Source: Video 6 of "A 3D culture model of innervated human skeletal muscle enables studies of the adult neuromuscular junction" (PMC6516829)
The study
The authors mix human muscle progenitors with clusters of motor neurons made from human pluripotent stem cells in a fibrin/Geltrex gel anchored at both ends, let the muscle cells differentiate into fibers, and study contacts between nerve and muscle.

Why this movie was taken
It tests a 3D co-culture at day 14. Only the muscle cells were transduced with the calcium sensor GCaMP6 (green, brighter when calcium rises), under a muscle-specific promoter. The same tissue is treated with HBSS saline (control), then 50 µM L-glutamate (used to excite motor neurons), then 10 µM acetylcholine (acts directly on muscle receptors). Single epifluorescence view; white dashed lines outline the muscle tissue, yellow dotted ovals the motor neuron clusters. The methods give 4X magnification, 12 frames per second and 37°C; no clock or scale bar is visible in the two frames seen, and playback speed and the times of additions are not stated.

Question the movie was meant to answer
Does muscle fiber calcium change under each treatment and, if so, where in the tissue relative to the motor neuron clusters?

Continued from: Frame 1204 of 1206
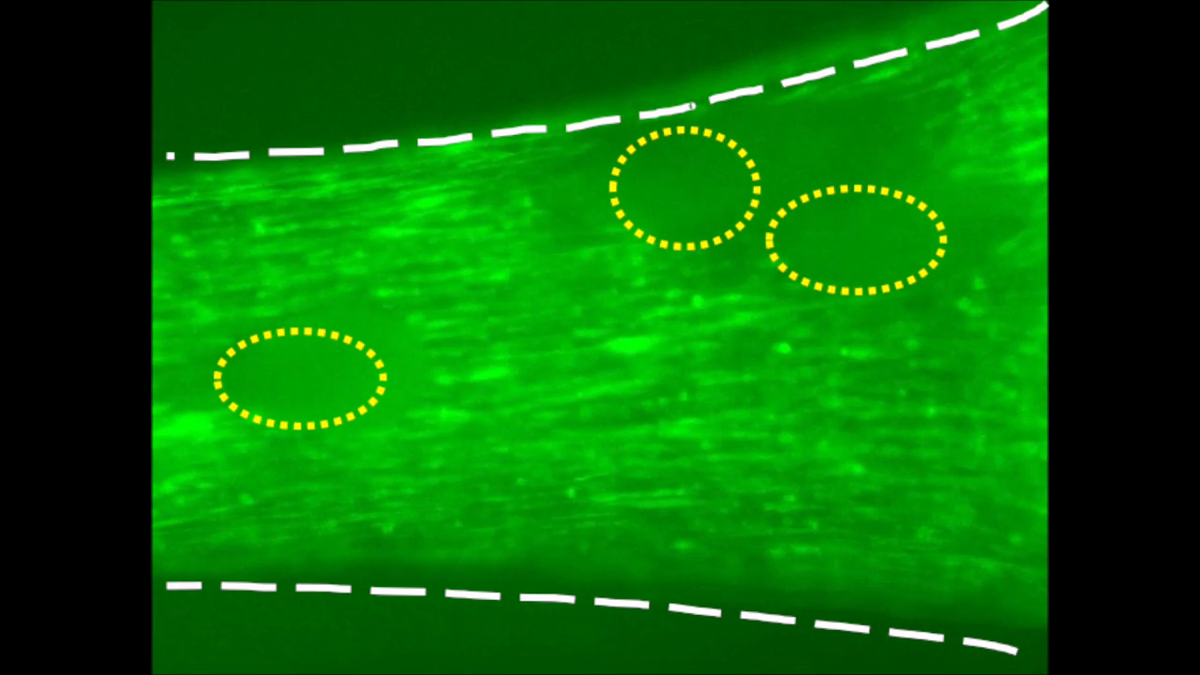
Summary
Muscle fibers raise calcium when depolarization triggers release from the sarcoplasmic reticulum, and GCaMP6 reports this in muscle only. A motor neuron can cause it by releasing acetylcholine onto nicotinic receptors, and bath acetylcholine can do so directly. Times assume 12 frames per second and ignore probable cuts near frames 401 and 756.

At first most fibers rest, with single fibers firing now and then (frames 37, 67, 121). The HBSS label appears at frame 157 (13 s), but fluid probably arrives near frame 180 (15 s); about a second later a minority of fibers fire, some repeatedly, and the tissue is quiet by frame 334. Glutamate arrives near frame 490 (41 s) and fibers respond by 496. The response covers most of the cluster-bearing region by about frame 526 (44 s), and many fibers then fire in rhythmic pulses, still running at frame 754 (63 s) although the overall signal has fallen. Acetylcholine (label by frame 838, 70 s) excites both edges first, then nearly all visible muscle by frame 892 (74 s). The opposite edge starts recovering near frame 904 (75 s), the other edge near 960 (80 s), and calcium is still raised at frame 1204 (100 s).

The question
The movie clearly shows whether calcium changes but only partly shows how this relates to the clusters. Saline evokes weak, patchy pulses in about 1% of the tissue area at its peak (frame 202). Glutamate activates about 11% at once (frame 526), strongest between the narrower-end cluster and its nearby edge, in mid-tissue and beyond the paired clusters, and weak along the opposite edge. Acetylcholine excites both edges and then most muscle (frames 838–892), including fibers weak in glutamate, so those can respond. This fits innervation of a subset of fibers. Apart from one long fiber reaching a cluster border, fibers touching the clusters do not stand out, and axons are invisible. Blockers and a muscle-only control are not in this movie. In other movies of the study, glutamate gives only scattered flashes in muscle alone, and botulinum toxin or d-tubocurarine nearly abolishes its effect in another co-culture, so a synaptic route is likely but not proven for these fibers.

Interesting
1. Under glutamate many fibers pulse about every 1.5–2.5 s, each out of step with its neighbors (frames 514–754), whereas acetylcholine gives a smooth rise. I am sure of the trains, though saturation could hide pulses in acetylcholine, and not of the pacemaker: many independent motor neurons, or muscle firing rhythmically under steady depolarization. Record neurons and muscle together, and add a nicotinic blocker after the trains have started.

2. Separate fibers sometimes fire together without treatment (frames 457–460 and 787–790), and fibers in these groups are among the first to answer glutamate (frame 496). They could share a motor neuron or simply be the most excitable. I am sure of the events, less of the cause, since near-simultaneous flashes also occur in a muscle-only movie. Test with tetrodotoxin or a nicotinic blocker.

3. Muscle stays dim around the paired clusters even as neighbors respond to acetylcholine (frame 853), and a dim zone returns around the narrower-end cluster (frame 1165). Clusters may exclude or displace fibers, so axons would have to cross a gap to reach muscle. I am moderately sure, because defocus could look similar. Confocal staining for myosin and neurofilament would test it.

4. Acetylcholine recruits edges before deep fibers, and edges recover first (frames 838–1045). A muscle-only tissue in the same study shows a similar order, so neurons are not needed for it. This suggests slow agonist penetration followed by receptor desensitization. I am fairly sure of the penetration, less of the desensitization, since saturation and thickness distort timing. Track a fluorescent tracer, repeat acetylcholine pulses, and compare carbachol at lower exposure.

